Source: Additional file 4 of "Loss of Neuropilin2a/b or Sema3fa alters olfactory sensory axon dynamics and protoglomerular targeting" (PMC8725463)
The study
Olfactory sensory neurons sit in the olfactory epithelium and send axons through the olfactory nerve to targets in the olfactory bulb called protoglomeruli. Two classes, marked by OMP or TRPC2 expression, normally end in different protoglomeruli. The authors test whether the guidance receptors Nrp2a and Nrp2b and the semaphorin Sema3fa contribute to this, using mutant larvae.

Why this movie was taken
It is the homozygous nrp2a mutant (nrp2a−/−) example, paired with a separate movie of an nrp2a+/− sibling. One olfactory hemisphere of a live, anaesthetised, agarose-mounted fish is shown in a single panel. Green is TRPC2:Venus (TRPC2-class neurons and their axons); magenta is OMP:RFP (OMP-class neurons and their axons). Each frame is a maximum projection of a spinning-disk confocal z-stack (1 µm steps), taken every 10 min for 680 min from 32 hours post fertilization. The printed clock starts at 0 min. Scale bar 20 µm.

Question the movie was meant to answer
Without Nrp2a, where do TRPC2-class axons go in the olfactory bulb, and how do their growth cones behave over time?

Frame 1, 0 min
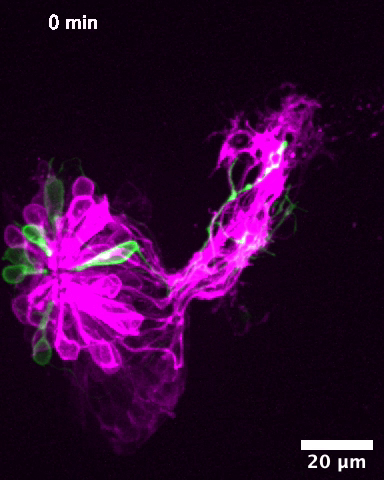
Olfactory sensory neurons wire the nose to the brain. Each bipolar neuron sends a dendrite to the epithelial surface and an axon through the olfactory nerve to a protoglomerulus, an early meeting point with the bulb. OMP-class neurons (in other work, the ciliated type) and TRPC2-class neurons (microvillous) normally choose different protoglomeruli. Nrp2 receptors in growth cones typically transduce class 3 semaphorin cues, often as repulsion. Removing Nrp2a tests whether TRPC2 growth cones need it to stay out of inappropriate territory.

The epithelium is already organised: cell bodies form a rosette with dendrites converging on its centre, and axons gather at a narrow exit into the nerve. OMP axons are the majority and have built a thick bundle that frays into filopodia-fringed endings in the bulb. TRPC2 neurons are few, about half a dozen clear cell bodies, so single processes can be followed. One strongly labelled TRPC2 axon runs along the nerve, forks or parts from a neighbour, and carries a varicose process deep among distal OMP axons. Fainter TRPC2 filopodia explore the opposite margin.

Targeting is therefore under way. The deep process may be an early error, but the projection flattens depth and one time point cannot separate exploration from commitment.

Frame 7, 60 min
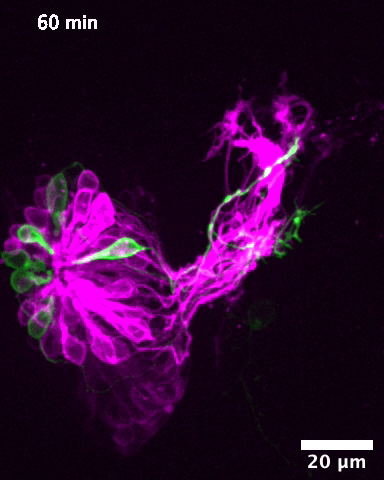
The TRPC2 axons are pruning and advancing selectively. The labelled axon withdrew its side branch toward the near-side OMP tuft within the first 10 min, while keeping the branch deep in the distal OMP bundle. That branch did not grow steadily: its tip rounded into a bulb and stalled or slipped back until about 40 min, then slimmed and pushed on, a net gain of only a few micrometres. Probably actin-driven filopodia sample while microtubules stabilise one branch.

A second, thinner TRPC2 process meanwhile climbed through the OMP bundle from the TRPC2 cluster at the bundle's base. It lengthened from roughly 12 to 25 µm between 10 and 40 min and now runs beside the deep tip, so two TRPC2 processes with different roots have entered OMP territory. This fits lost repulsion without Nrp2a, but does not yet show mistargeting.

On the opposite margin, scattered TRPC2 filopodia consolidated into a branched, spiky growth cone just outside the OMP bundle. OMP endings resolved into two distal tufts, perhaps early sorting. A TRPC2 axon from the lower epithelium, already faintly traceable around the rosette to the nerve exit at 0 min, has brightened, probably as its neuron accumulates reporter.

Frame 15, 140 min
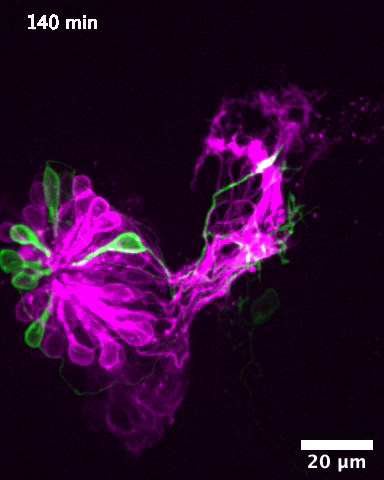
The TRPC2 axon among distal OMP axons has stopped advancing and now cycles between probing and withdrawal. Its slim tip drew back over the first 30 to 40 min into a bright bulb at the base of the OMP tufts, extended again at 110 min, blunted by 130 and sharpened by 140, ending a few micrometres short of its earlier reach. Such cycles probably reflect filopodial protrusion alternating with actomyosin-driven retraction. The shaft remains, now sharply bent, so the axon holds its position without committing to a target.

The thinner TRPC2 process beside it kept its shaft inside the OMP bundle throughout. Its tip reached past the deep axon's bulb around 100 min, ran against the deep tip at 110 to 120, and by 140 points toward the far side of the bundle with a small fan of filopodia, so it may be starting to turn out.

On the opposite margin, the TRPC2 growth cone sent long branches outward and distally around 100 min, then fell back to short filopodia; further fine TRPC2 processes now emerge below this part of the bundle. The two OMP tufts have merged into a continuous arching mesh, weakening my suggestion of early sorting. The lower TRPC2 neuron's axon along the rosette rim keeps brightening and carried two swellings at 90 min, probably cargo or membrane on an axon that had already reached the nerve.

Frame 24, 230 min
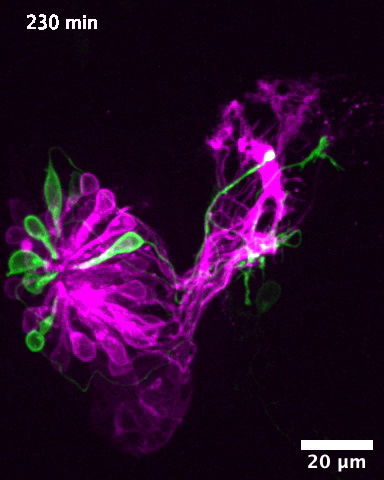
One TRPC2 axon stays arrested while another leaves the OMP bundle. The deep axon probed distally again around 170 to 180 min, then withdrew into a compact bulb at the base of the OMP mesh, keeping its shaft. Adhesion there probably balances retraction, so it lingers without advancing.

The thinner TRPC2 process that had run beside it within the bundle turned out through the far side at about 150 min, hesitated, and gained roughly 10 µm between 170 and 220 min; its growth cone then splayed into diverging branches, a shape typical of pausing and steering. Its shaft traces back through the OMP axons to the TRPC2 cluster at the bundle's base, so it is not a branch off the distal part of the deep axon. Entering and crossing OMP territory fits loss of a repulsive boundary, but one fish cannot establish the cause.

At the proximal margin, TRPC2 filopodia dwindled to a looped process, while a branch below repeatedly extended and shortened. The lower TRPC2 neuron has rounded and its dendrite has beaded, possibly from stress, though its axon persists.

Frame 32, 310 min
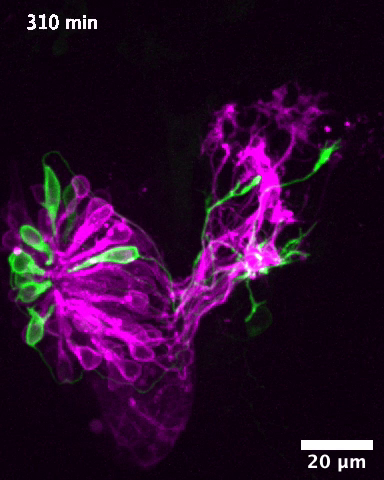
The TRPC2 axon beyond the OMP bundle has resolved its steering choice. Within 10 min its splayed growth cone lost the lateral branch. The distal branch hesitated, then advanced to give a net gain of roughly 5 µm by 270 min, and has since mostly paused as a compact cone with short filopodia. Selective retraction around one stabilised branch probably produced the turn, and the axon still shows no return to the bundle.

The deep axon is remodelling behind its arrested tip. Its shaft swelled at the bend by 260 to 270 min and sprouted side branches by 280, then the terminal bulb thinned and slipped back slightly at 310. Probably its tip adhesion weakened while growth machinery shifted to the shaft, so its position among OMP axons looks less permanent.

At the proximal margin, TRPC2 filopodia regrew into a spiky spray, while the branch below repeatedly reshaped its tip beside a faintly labelled cell.

The lower TRPC2 neuron regained a flask shape and smooth dendrite, so its earlier rounding was reversible and not a sign of degeneration.

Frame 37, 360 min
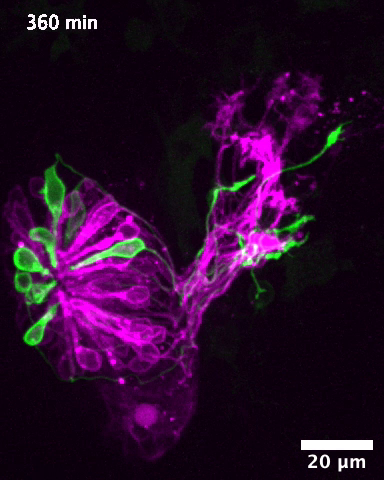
The two most advanced TRPC2 axons are diverging: one creeps onward while the other gives up ground among OMP axons. Beyond the bundle, the growth cone widened at 320 min, stretched into a long leading process with a basal side branch at 330, probed again at 350 and was compact by 360. Allowing for tissue drift, it gained only 2 to 3 µm, probably because shaft consolidation followed only part of each protrusion.

The deep axon's side branches were largely gone by 340 min, so shaft sprouting has not produced a replacement path. Its terminal segment thinned and withdrew a few micrometres from the dense OMP mass, while its bend sharpened, consistent with weakening tip adhesion. Entry into OMP territory has therefore not meant stable targeting, even without Nrp2a.

At the proximal margin, the TRPC2 spray collapsed by 340, then regrew as two thicker branches flanking the OMP endings. The probing branch below shortened overall. Local exploration continues, but no branch is clearly committed.

A large, rounded OMP:RFP body is now visible near the lower rim of the rosette at 340 and in the tissue below it by 360. It differs from the flask-shaped neurons and may be a cell carrying RFP-labelled material.

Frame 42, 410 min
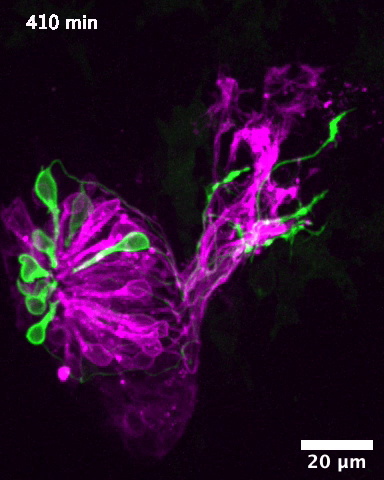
The TRPC2 growth cones are cycling between protrusion and withdrawal, and only one branch makes a clear gain. Beyond the OMP bundle, the leading axon threw out a long, slender process at 380 min, lost it by 390, probed again at 400 and is now kinked, with almost no net advance. Its protrusions probably retract before microtubules can consolidate them.

The deep axon re-extended to the dense OMP mass at 380 and 400 min, falling short between. This corrects my reading of a progressive retreat: it still returns to OMP territory without settling. Both axons extended and withdrew together, possibly by chance or through a shared tissue influence.

At the proximal margin, the upper TRPC2 branch straightened and lengthened by roughly 7 µm from 380 min on, holding most of that gain, so it may be stabilising. Its neighbour splayed into fine filopodia, while the separate probing branch below shrank away. This looks like selective stabilisation, though the target remains unclear.

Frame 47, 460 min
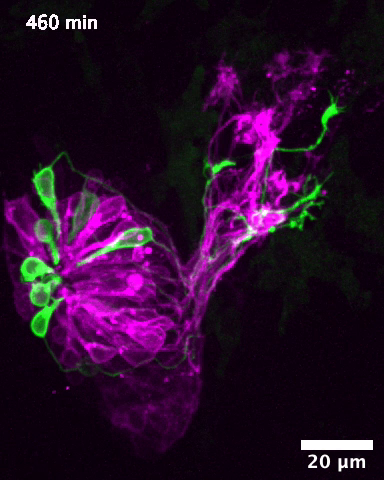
The TRPC2 growth cones are changing direction and shape more than gaining ground. Beyond the OMP bundle, the leading cone shed its long tip by 430 min and stayed compact as its shaft bent distally; at 460 it fans out short filopodia. This is probably steering on a shaft that is not being extended much.

The deep axon withdrew by roughly 3 to 4 µm overall, ending in a short, blunt tip clear of the dense OMP mass. A new, very thin TRPC2 process has risen from the basal cluster through the OMP bundle, beside the leading axon's shaft, by 420; by 440 it turned toward the deep axon's tip, so more TRPC2 processes are still entering OMP territory.

At the proximal margin, the upper TRPC2 branch shot out a slender process at 420, fell back, and now ends in a frayed cone with little net gain. It keeps its shaft, which fits local stabilisation, but not arrival at a target.

The OMP:RFP body appears to travel below the rosette, then back into it by 450 to 460, covering up to about 20 µm between frames. If it is one object, it may be a phagocyte carrying neuronal debris. From 440, a small OMP:RFP spot also sits within the outline of the nerve-side TRPC2 soma; it could be internal or only overlapping in projection.

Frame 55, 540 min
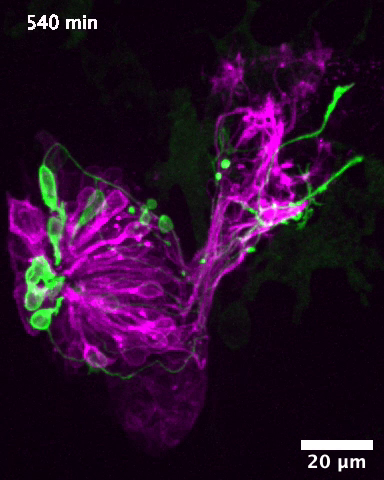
A TRPC2 neuron on the nerve side of the rosette is dying, probably by apoptosis. Its soma still had a smooth outline at 500 min, became angular at 510 and had broken into rounded fragments by 520, which dispersed along the rosette's edge by 540. The deep axon in the bulb had reached back toward the OMP mass by 500, then balled up at 510 and was reduced to isolated spheres by 540, with new beads along the nerve. This synchrony suggests one cell, so the deep axon's wandering ends in loss rather than a targeting decision. The OMP:RFP spot within its outline persisted up to the collapse and might mark earlier trouble. Phototoxicity or normal developmental death could explain it; one cell cannot implicate nrp2a.

The other TRPC2 axons are healthy: the one beyond the OMP bundle gained about 4 µm, and the upper proximal-margin branch about 7 µm on a straightened shaft. The thin process from the basal cluster also outlived the deep axon and by 520 to 540 sent a fine branch distally on the near side. Their survival argues that none of them branches from the dying cell.

The mobile OMP:RFP body sat beside this neuron at 470, left the rosette by 480 and then split, so it was elsewhere when the soma broke up. That fits a roaming phagocyte, but not one seen eating this neuron.

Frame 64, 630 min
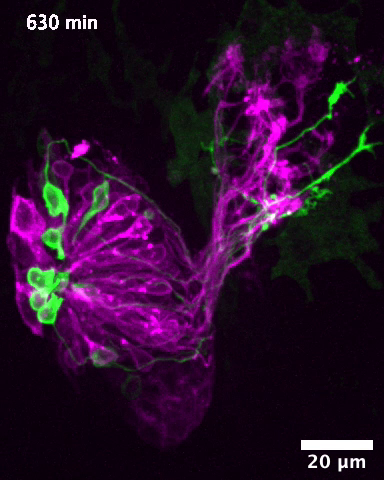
The dead TRPC2 neuron is being cleared at both ends. Near the rosette, its soma fragments dwindled by 560 min to two main bodies; the brighter one drifted out into the space beside the nerve, dimmed to a ring by 580 to 590, then was gone by 600, while the fainter one lingers. In the bulb, the axon remnants were reduced to one bright body, which faded steeply after 610. Phagocytosis probably explains this, since Venus dims in acidifying phagosomes and microglia engulf neuronal remnants elsewhere in zebrafish (PMC4553390), though no engulfing cell is clearly seen. The neighbouring TRPC2 axon stayed continuous, so the loss is selective.

The OMP:RFP body, apparently inside the rosette again at 570 and at its outer edge by 600, moved some 13 µm between 620 and 630, fitting an actively migrating phagocyte.

Beyond the OMP bundle, the leading growth cone reached out near 590, splayed at 600 and contracted with little net advance. The proximal-margin axon extended at least 5 µm, and its tip forked by 600 and stayed forked, suggesting a new steering choice. On the near-side margin, a small spiky TRPC2 process beside the fading remnant and the branch from the basal cluster both persist, so exploration continues without a common target.

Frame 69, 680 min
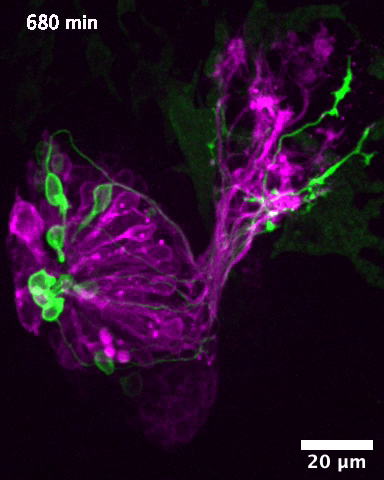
The leading TRPC2 growth cone is steering distally rather than settling. It lengthened by 650 min, partly drew back around 660, then sent out a slender tip at 680, a net gain of roughly 4 µm. That final reach is untested, since similar processes retracted before. Its shaft can still be followed back inside the OMP bundle to the shared TRPC2 cluster at the bundle's base. The proximal-margin axon keeps remodelling its fork without clear net gain, probably still testing two directions. The fine TRPC2 process that crossed the bundle from the basal cluster has extended distally on the near side, along OMP axons.

The OMP:RFP body moved nearly 40 µm to the rosette's edge near the nerve by 640, paused, then appeared on the lower rim by 660 beside a younger TRPC2 neuron that has gained Venus signal late in the movie. There it became a lobed cluster. If it is one object, this favours a fast phagocyte with RFP-filled phagosomes. That neuron narrowed but remains intact. Other somata have also become Venus-positive, so TRPC2 neurons are still being added or switching on the reporter.

The movie ends with TRPC2 axons on separate routes and no shared target; one fish cannot attribute this to Nrp2a loss.

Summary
Olfactory sensory neurons connect the epithelium to the bulb. Bipolar cells converge their dendrites at the rosette centre and send axons through one nerve exit, where growth cones test the territory through repeated protrusion and retraction. OMP axons form the scaffold throughout, and a few TRPC2 axons explore along and beyond it, while further neurons gain Venus signal during the movie. One TRPC2 axon was deep among OMP axons at 0 min. It stalled and probed without settling, then fragmented at 510 to 540 min as a TRPC2 soma on the nerve side of the rosette broke up, so the two probably belonged to one cell. Its remnants were largely cleared by 680. A second TRPC2 process climbed through the OMP bundle from its base within the first 40 min, ran beside the deep axon, and turned out through the far side at about 150. It steered distally after 230 and kept growing in bursts with pauses, never returning to the bundle. A third, at the proximal margin, stabilised one branch from about 380, lengthened by 540 and forked by 600. A thin fourth rose through the bundle by 420 and crossed to the near side. All surviving TRPC2 growth cones were still exploring at the end.

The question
This movie answers the question partly. Without Nrp2a, TRPC2 axons took several routes: deep into OMP territory (0, 230 min), through and beyond the OMP bundle (60, 230, 680 min), and outward from the proximal margin (540, 680 min). Growth cones advanced intermittently, and side branches were often lost within 10 to 20 min. Shafts persisted better than tips. In the nrp2a+/− sibling, TRPC2 axons also enter the OMP bundle and probe past its far side, so entry alone is not special to the mutant. Two differences stand out. The sibling keeps a TRPC2 growth cone on the near side of the bundle throughout, whereas the mutant has little there until late. The sibling's longest distal excursion, reaching among distal OMP endings by 610 min, is largely withdrawn by 680, whereas the mutant's leading axon stayed out for more than 500 min and its deep axon was lost by death. This suggests weaker correction of excursions without Nrp2a, but it is one fish of each genotype. Final targets are not shown, because protoglomeruli are not outlined, depth is projected and no surviving axon had settled.

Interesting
1. One TRPC2 soma and a distant axon fragmented together while neighbours survived. I am fairly confident this is one cell dying. An OMP:RFP spot lay within the soma's outline from 440 min, and a roaming OMP:RFP body passed beside it at 470 but had left before the collapse. That body may be a phagocyte, but I am unsure, since it is not seen engulfing this neuron. Annexin V or caspase reporters, a macrophage/microglial reporter and lower-light controls would separate normal death from phototoxicity and identify the engulfing cell.

2. Broad, dim Venus-channel shapes flank the nerve and bulb by 360 min and are clearer at 540 and 680. Similar shapes appear in the nrp2a+/− sibling, so they are not specific to the mutant. They could be non-neuronal cells with leaky reporter expression, or autofluorescence. Imaging non-transgenic siblings and glial, neural-crest or skin markers would decide.

3. TRPC2 neurons far from the nerve send axons around the rosette's rim, one already complete at 0 min; the sibling shows such detours too. A guiding basal surface is a guess. Laminin labelling, or local ablation of the rim, could test whether these axons follow extracellular matrix or earlier axons.

